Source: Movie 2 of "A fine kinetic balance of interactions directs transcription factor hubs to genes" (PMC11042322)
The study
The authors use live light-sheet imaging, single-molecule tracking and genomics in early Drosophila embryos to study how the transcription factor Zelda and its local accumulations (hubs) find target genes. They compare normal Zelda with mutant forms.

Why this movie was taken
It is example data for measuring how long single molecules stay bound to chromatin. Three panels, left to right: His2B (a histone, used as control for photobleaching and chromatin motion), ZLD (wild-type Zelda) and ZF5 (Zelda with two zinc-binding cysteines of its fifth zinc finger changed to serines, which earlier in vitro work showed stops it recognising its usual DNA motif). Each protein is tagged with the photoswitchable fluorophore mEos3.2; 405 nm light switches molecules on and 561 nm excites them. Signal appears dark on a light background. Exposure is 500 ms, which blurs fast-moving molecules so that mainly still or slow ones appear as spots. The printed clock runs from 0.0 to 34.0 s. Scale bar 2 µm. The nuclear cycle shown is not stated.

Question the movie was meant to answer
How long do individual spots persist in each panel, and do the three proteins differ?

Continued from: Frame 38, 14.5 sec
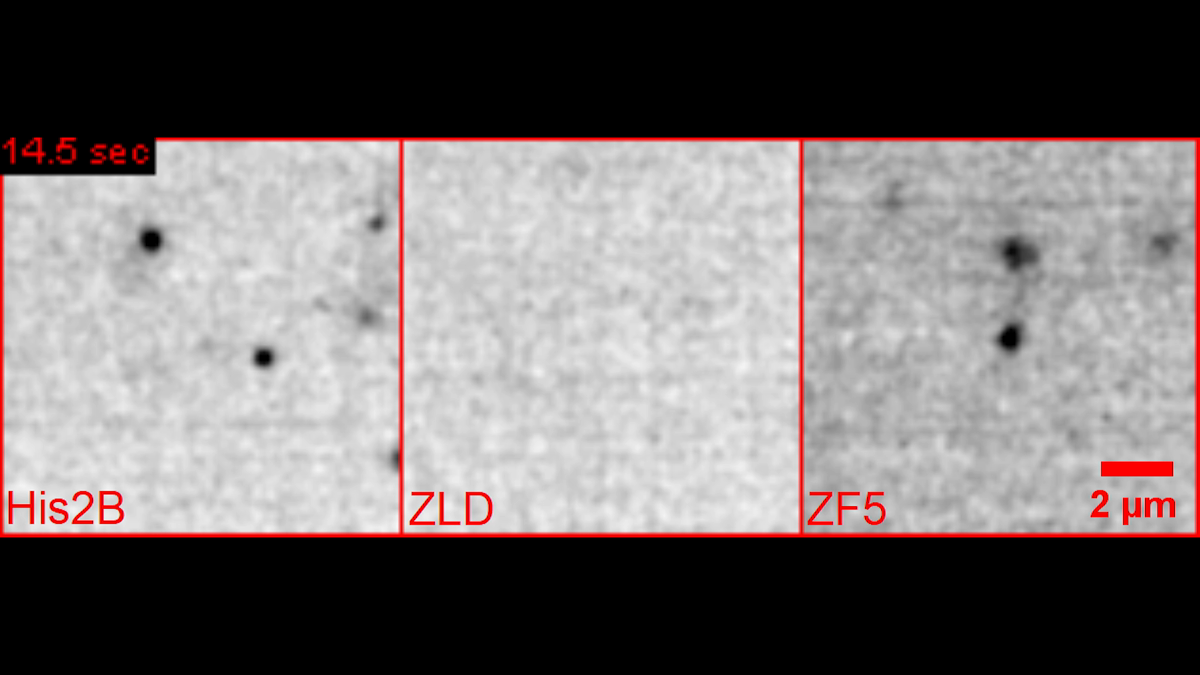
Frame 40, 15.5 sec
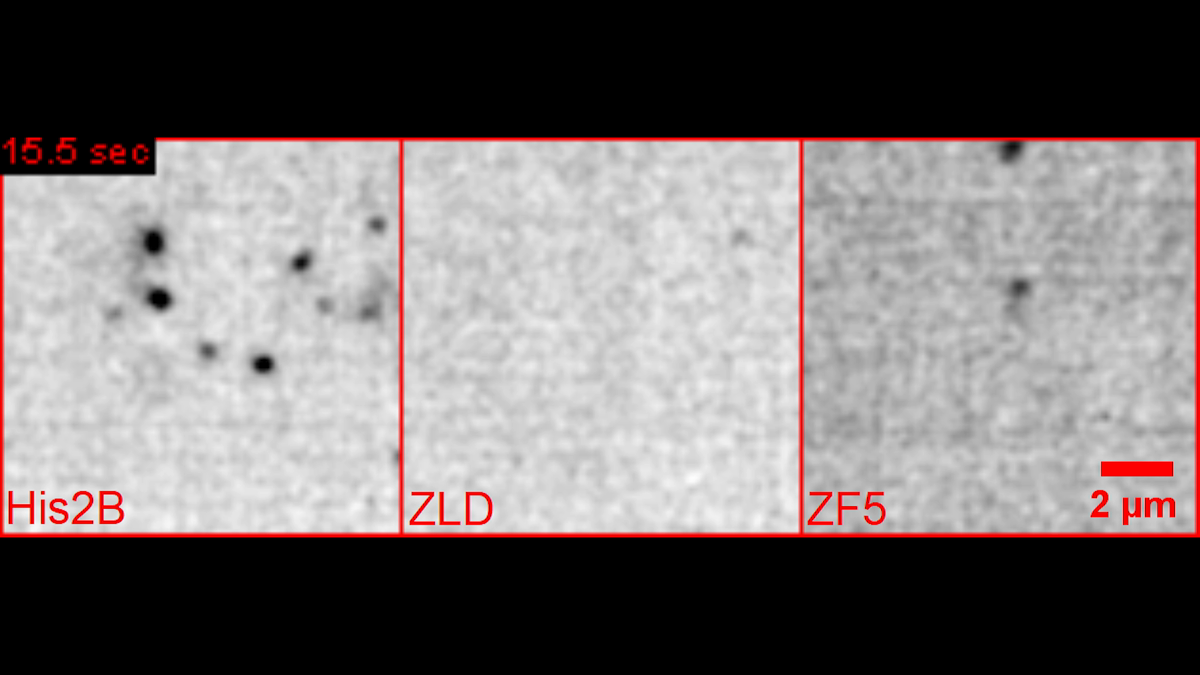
ZF5 is losing its grip, while histone H2B stays locked in chromatin. The compact ZF5 molecule I called retained at 14.5 s is dimmer by 15.0 s, shifted about 0.2 µm and trailing a lobe; at 15.5 s a spot with a tail lies about 1.5 µm away, in the lobe's direction. The simplest reading is one mutant molecule released from a short hold and then slowing, although two molecules could look the same. Its neighbour vanishes by 15.0 s as an elongated signal appears about 2 µm away, another possible wanderer. Since the first molecule barely moved in that half-second, nuclear drift alone cannot explain both.

Four His2B molecules appear together at 15.0 s, most likely photoswitched while already in nucleosomes, and all hold within about 0.2 µm to 15.5 s. The edge histone fades in place, by bleaching or leaving the field.

Wild-type Zelda gives only a faint mark from 15.0 to 15.5 s, but within about 0.1 µm of the dim spot of 12.0–12.5 s, and a similar one was there at 0.5 s. It is as wide as a real molecule, so it may be Zelda held slightly out of focus and blinking, or several molecules visiting one place.

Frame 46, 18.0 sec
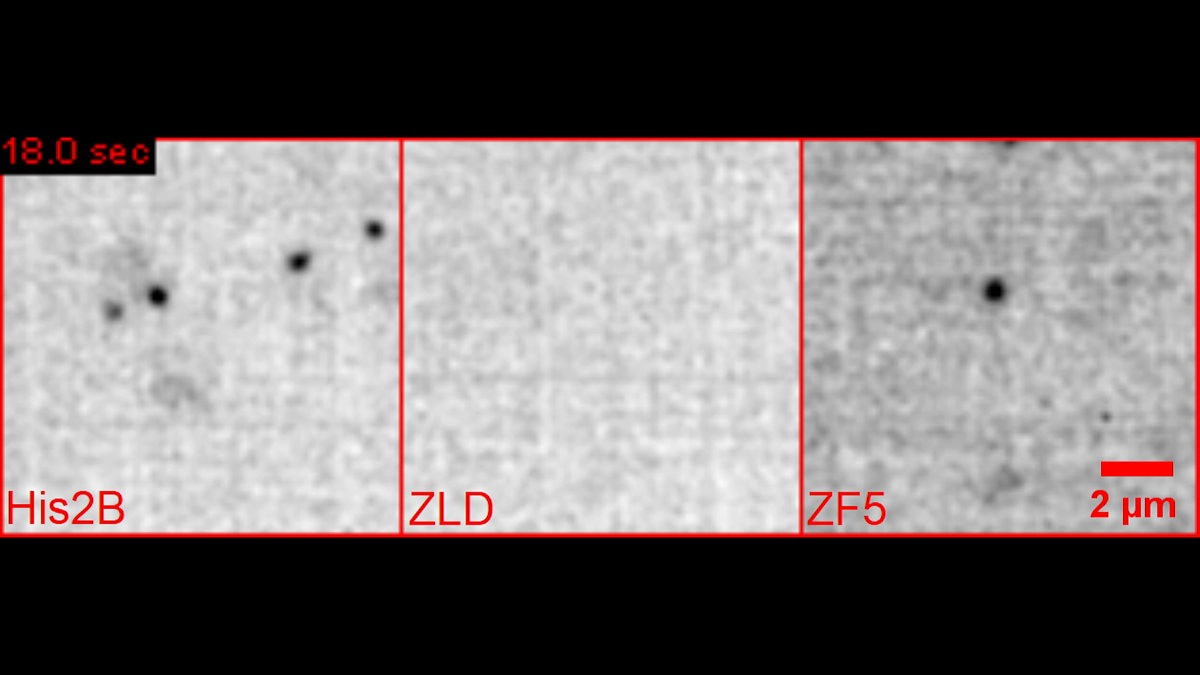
Histone H2B stays in nucleosomes while its fluorophores flicker. The strongest His2B molecule seen since 15.0 s holds within about 0.1 µm through 18.0 s, and its upper neighbour lasts until 17.0 s. Two other histones go dark, one at 16.0–16.5 s and one at 16.5 s, then both return by 17.0 s within about 0.2 µm. Since the strongest molecules stay bright throughout, mEos3.2 blinking explains this better than a whole-nucleus focus shift. Another His2B molecule is compact at 17.0–17.5 s, then gives way to a broad smear nearly 1 µm away. That smear may be an out-of-focus molecule or unincorporated histone, so not every His2B signal need be nucleosomal.

Both ZF5 molecules of 15.5 s are gone by 16.0 s. Strong, compact mutant spots at 17.0 and 18.0 s lie over 3 µm apart, so they are probably different molecules; the first lasts one frame.

Wild-type Zelda loses its faint mark and shows no clear molecule afterwards, adding no residence information.

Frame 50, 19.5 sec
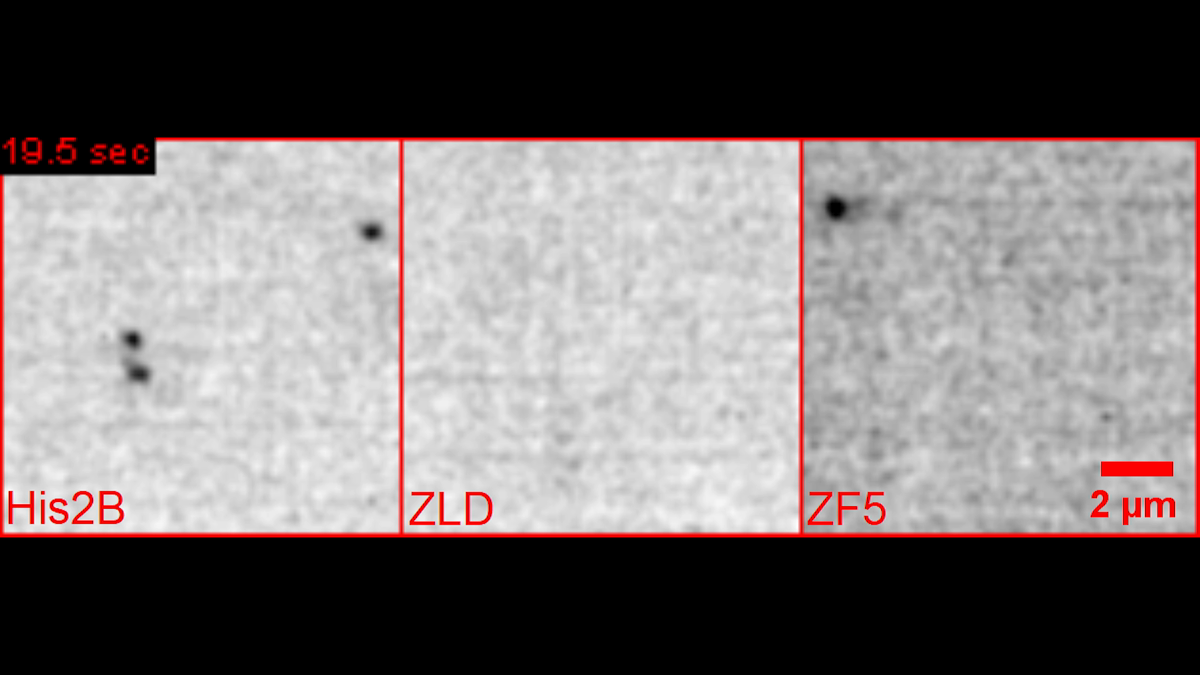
Histone H2B remains in nucleosomes while its fluorophores switch on and off. One His2B molecule brightens in place from 18.0 to 18.5 s, dims at 19.0 s and is gone at 19.5 s. Another keeps its place within about 0.1 µm but dims before disappearing. Dimming without spreading suggests a fluorophore going dark partway through an exposure, though focus drift is possible. A third is lost in one step by 18.5 s, the edge histone persists throughout, and two new ones hold from 19.0 to 19.5 s.

ZF5 is retained briefly: the compact molecule of 18.0 s is dim but unmoved at 18.5 s. At 19.0 s an elongated spot lies about 0.6 µm away and another about 1.4 µm away; either could be that molecule moved on, or both new. The strong ZF5 spot at 19.5 s, about 5 µm from both, is probably a different molecule.

Wild-type Zelda gives only a broad smear at 19.0 s, probably mobile or out of focus, with no measurable binding.

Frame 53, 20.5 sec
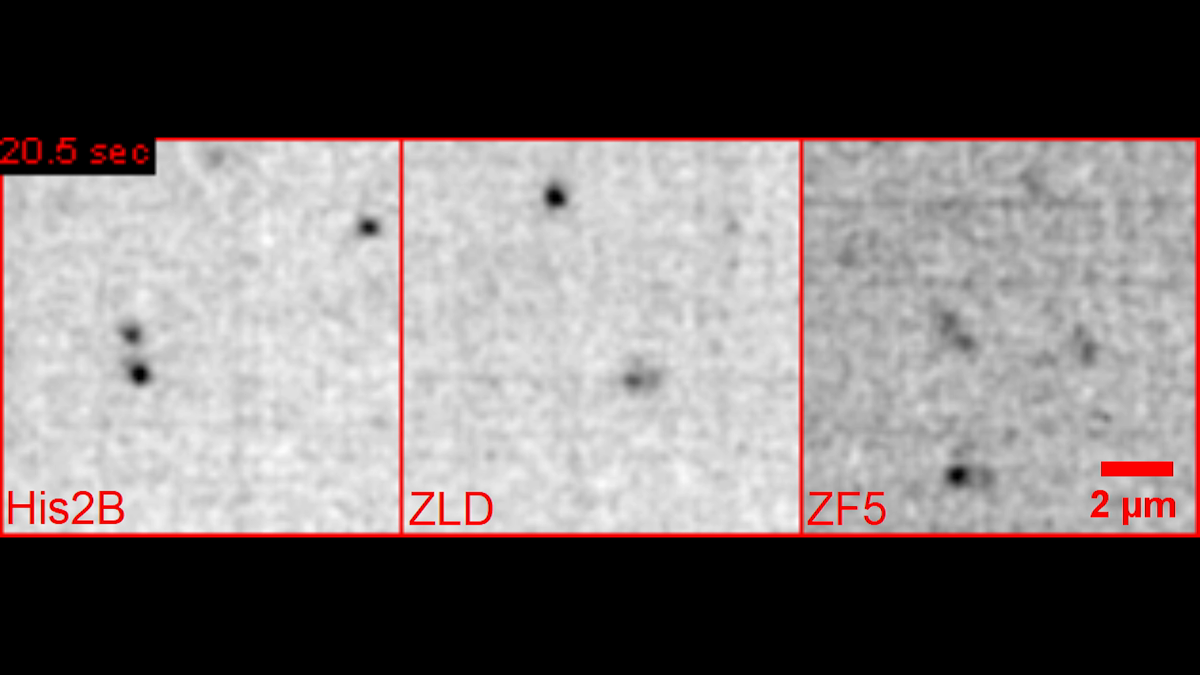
Wild-type Zelda stays visible for two sampled frames again, though it is not held rigidly. A compact Zelda molecule, newly switched on or captured, appears at 20.0 s and is still compact and stronger at 20.5 s, about 0.4 µm away. The three persisting histone H2B molecules move only about 0.2 µm or less over the whole second, so ordinary chromatin motion is a poor explanation. Zelda may have let go and rebound nearby, as expected in a local search, or a second molecule may have replaced it. Another Zelda signal goes from faint to a broad, lobed smear over 1.5 µm away, probably mobile protein.

The strong ZF5 molecule of 19.5 s has gone by 20.0 s, when a dimmer spot lies about 0.9 µm away, in the direction of its earlier tail, suggesting a loosened hold. Several ZF5 smears then accompany a new strong spot with a side lobe at 20.5 s: mostly mobile mutant protein, with occasional slowing. One histone dims in place while its neighbour brightens, fitting fluorophore flicker rather than release.

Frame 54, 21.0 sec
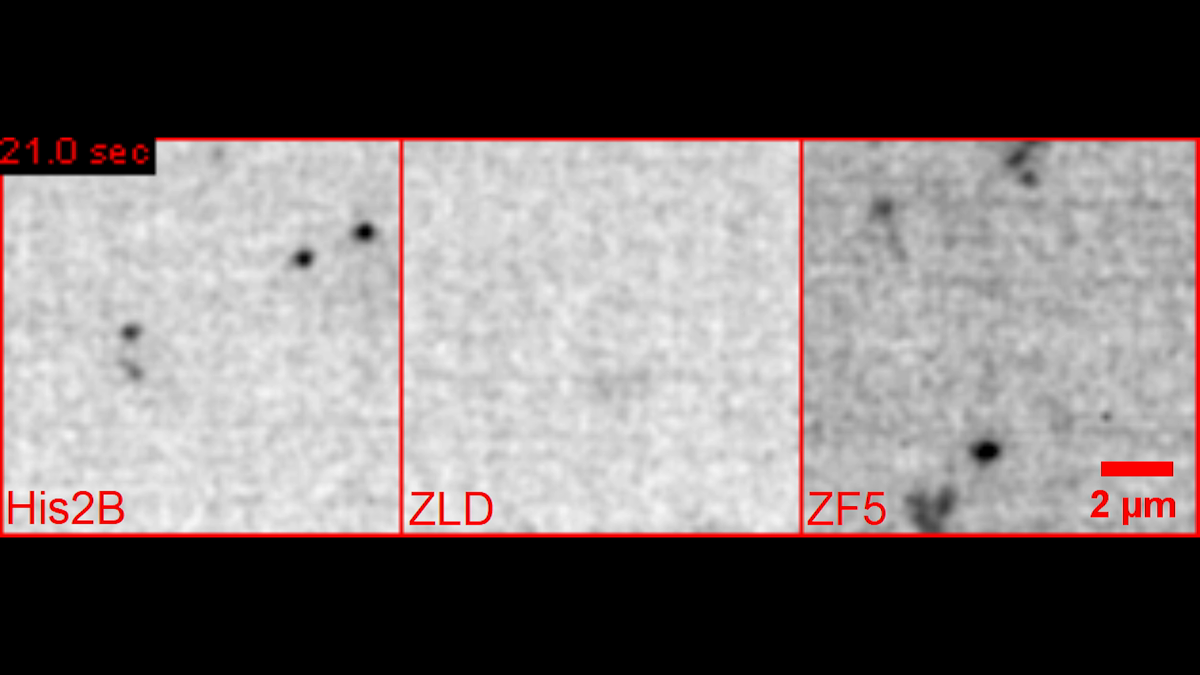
Wild-type Zelda again goes from held to undetectable within half a second. The compact molecule that seemed to rebind at 20.5 s leaves no smear at 21.0 s, so its visible stay spans only two sampled frames, and release, bleaching and blinking all remain possible ends. The lobed Zelda signal fades almost to background, as a mobile molecule leaving focus or bleaching would.

ZF5 remains mostly mobile, with one strong capture. The mutant spot of 20.5 s is gone, and a stronger, slightly elongated one lies about 1.1 µm away. It could be the same molecule after a hop, but a forked smear at a similar distance on the other side is an equally plausible continuation, so linking either would be risky. The earlier mid-panel smears are replaced by others elsewhere.

Three histone H2B molecules stay within about 0.2–0.3 µm. One of them, strong before, dims nearly in place, probably its fluorophore going dark. A compact histone also appears within about 0.1 µm of the one that dimmed at 19.0 s and was dark from 19.5 to 20.5 s, so it is more likely that fluorophore returning from a dark state than a new molecule.

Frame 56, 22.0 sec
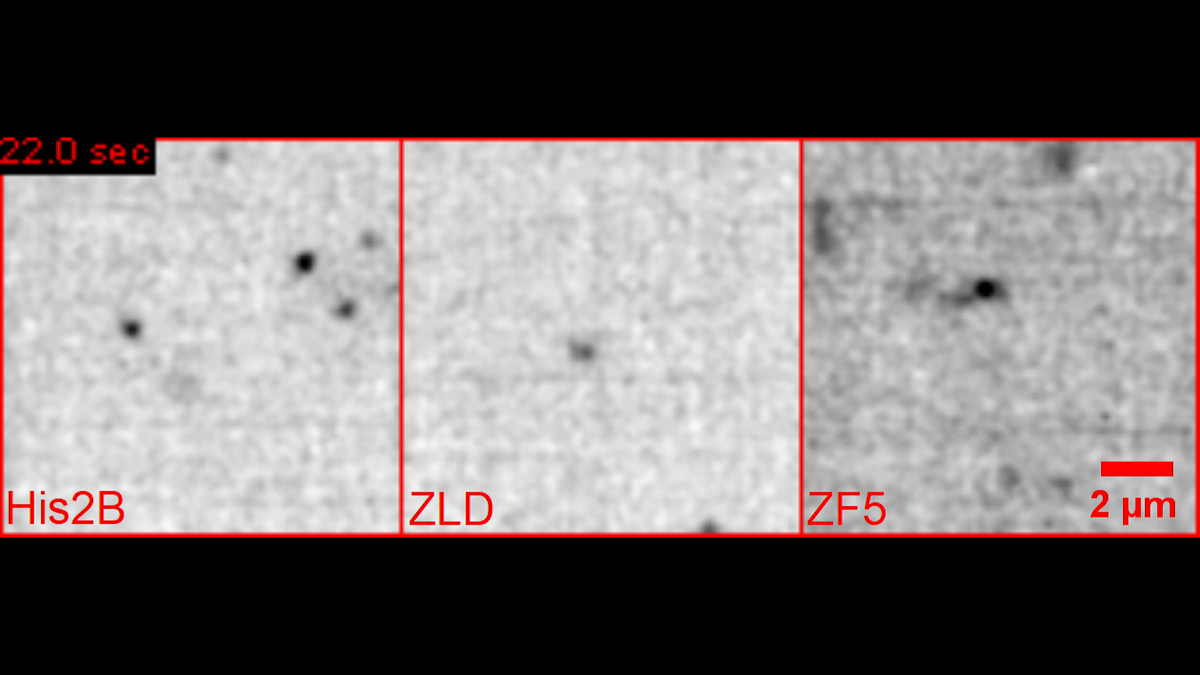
ZF5 shows a hold coming loose. The strong mutant molecule of 21.0 s becomes a streak at 21.5 s, starting about 0.4 µm away and reaching about 1 µm, and only faint smears remain at 22.0 s. Bleaching alone would not spread it, so release into slow movement is likely. Elsewhere, two dimmer ZF5 spots at 21.5 s give way to one strong spot about 1.4 µm away, with a tail pointing back toward them. This could be one molecule wandering and then being captured, or a new one.

Wild-type Zelda regains a spot at 21.5 s, and another lies about 1.1 µm away at 22.0 s. That could be a hop, but a faint Zelda mark closer by at 21.5 s could equally be its source. A dim Zelda molecule cut off by the panel edge holds its place in both frames, probably bound.

The His2B molecule that dimmed at 21.0 s is gone by 21.5 s, as a fluorophore going dark or drifting out of focus would look, while its neighbour about 1 µm away brightens slightly in place. Another dims sharply within about 0.2 µm, the returned histone stays bright, and a new one holds its place.

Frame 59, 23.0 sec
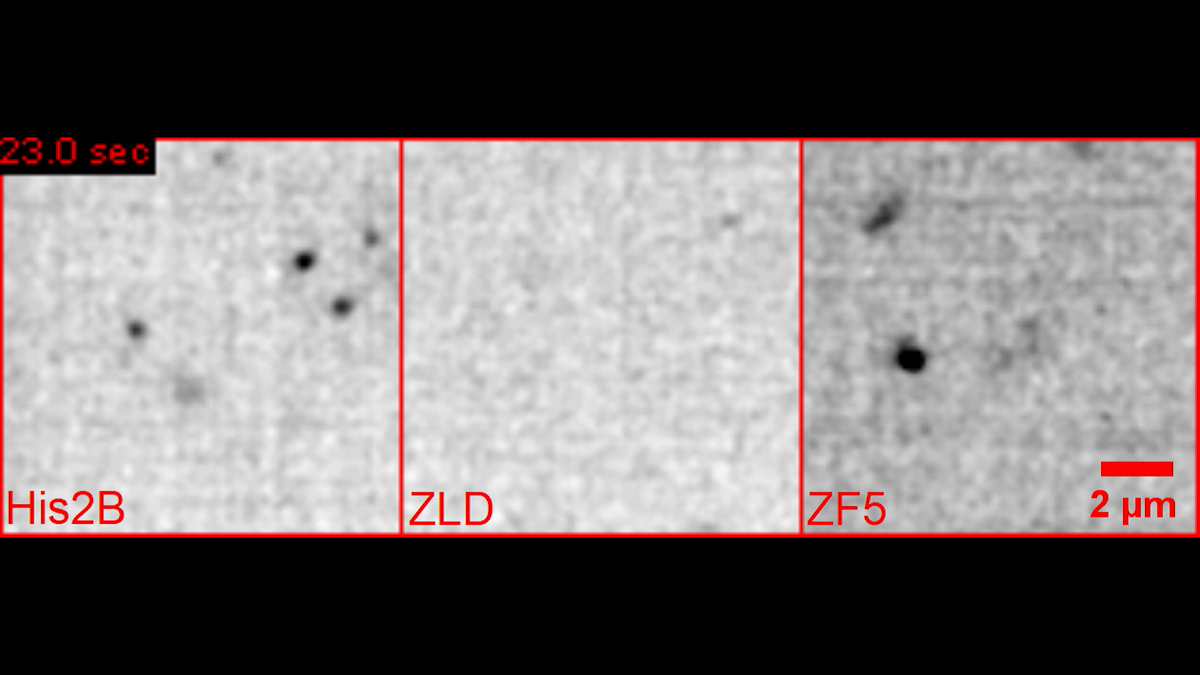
Wild-type Zelda shows one of its longer holds so far. The molecule at the panel edge, present since 21.5 s, keeps its place at 22.5 s and leaves only a trace there at 23.0 s. Dimming without spreading looks more like bleaching, blinking or focus loss than release, so about 1 s is probably a minimum stay. The other Zelda molecule vanishes by 22.5 s without a smear.

ZF5 still exchanges quickly. The strong mutant molecule is replaced at 22.5 s by a dimmer, irregular spot about 0.4 µm away, suggesting a loosened hold, with other dim signals nearby. By 23.0 s these are gone: a very strong spot lies about 1.2 µm from the nearest, captured or newly switched on, while a streak over 1 µm long elsewhere is probably a molecule moving during exposure.

Four compact histone H2B molecules stay within about 0.15 µm. A broad His2B signal persists within about 0.3 µm, more like an out-of-focus nucleosomal histone than a free one.

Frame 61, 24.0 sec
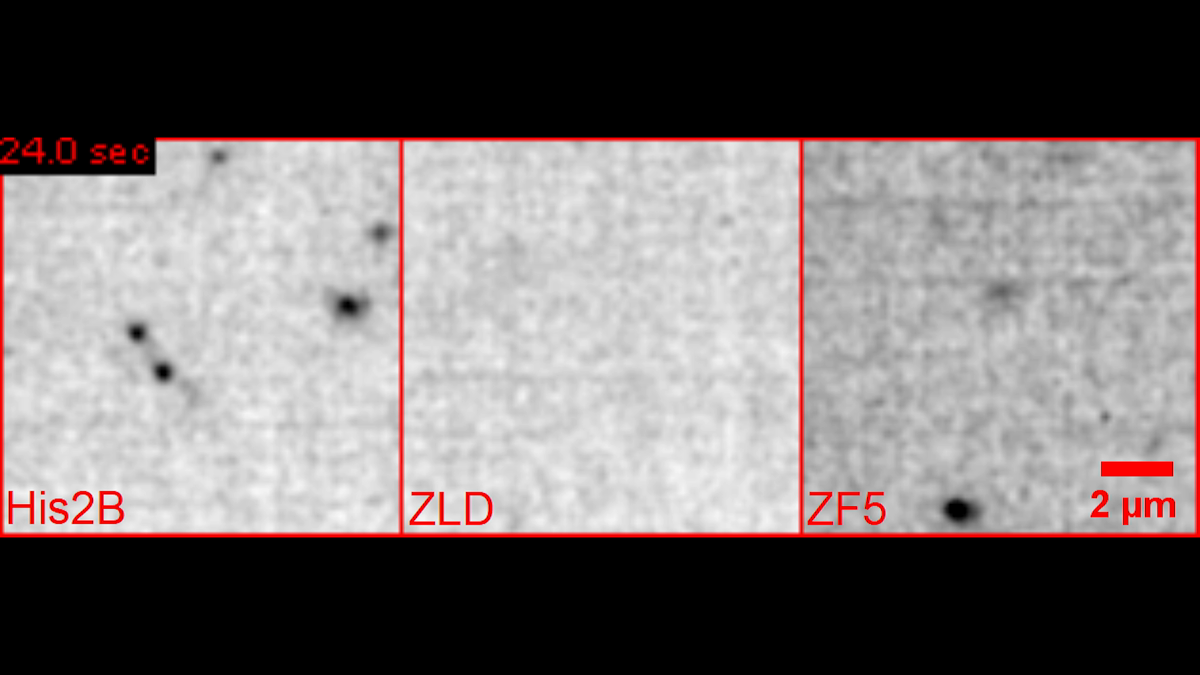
ZF5 again looks as if it alternates between wandering and capture. The very strong mutant molecule of 23.0 s is gone by 23.5 s without a smear, so release, bleaching and blinking are all possible ends. Near the lower edge, a blurred ZF5 signal at 23.5 s is followed at 24.0 s by a strong compact spot about 1.2 µm away, on the side toward which the blur extended. One molecule being slowed or captured fits, but a newly switched-on one would look the same.

Wild-type Zelda's trace reaches background by 23.5 s, leaving its roughly 1 s hold as a minimum, and no new molecule becomes visible.

The strongest histone H2B molecule vanishes in one step, as a single bleaching or blinking fluorophore would, while others stay within about 0.1–0.3 µm. A new compact histone holds from 23.5 to 24.0 s, about 0.9 µm from the broad His2B signal. That signal survives faintly as a tail, so two molecules are likelier than one mobile histone being captured.

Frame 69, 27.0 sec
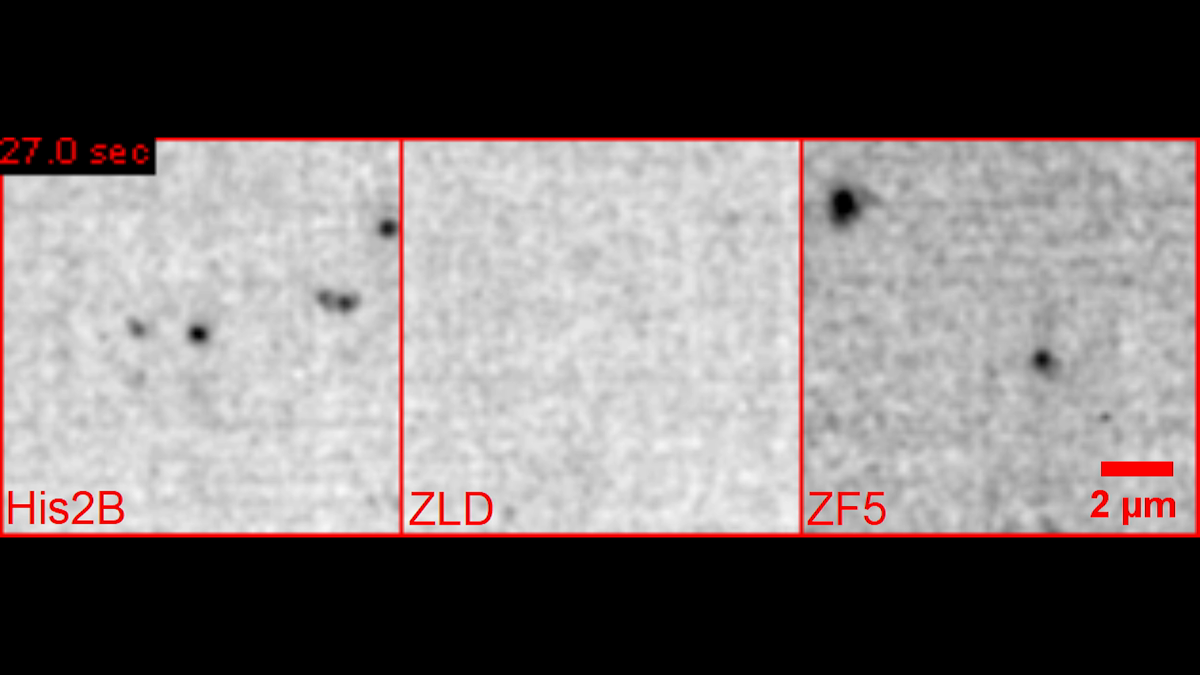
ZF5 keeps passing between wandering and short-lived retention without its motif-reading finger. One compact mutant molecule at 25.0 s dims, elongates and shifts about 0.6 µm by 25.5 s, then is gone, suggesting a loosened hold. A dimmer one stays within about 0.2 µm from 25.5 to 26.0 s beside a strong spot seen only at 26.0 s. Two smears at 26.5 s are then followed at 27.0 s by spots about 0.8 and 1.4 µm away; the nearer, very strong one trails back toward its smear, so capture is plausible there, though fresh photoswitching is possible.

Wild-type Zelda shows no clear molecule throughout, which adds no residence information and does not mean it is unbound.

Most histone H2B molecules hold within about 0.2 µm. One strong His2B signal resolves into two anchored molecules 0.6 µm apart. Another histone dims in place before a spot appears 0.7 µm away, more likely a neighbour switching on than movement.

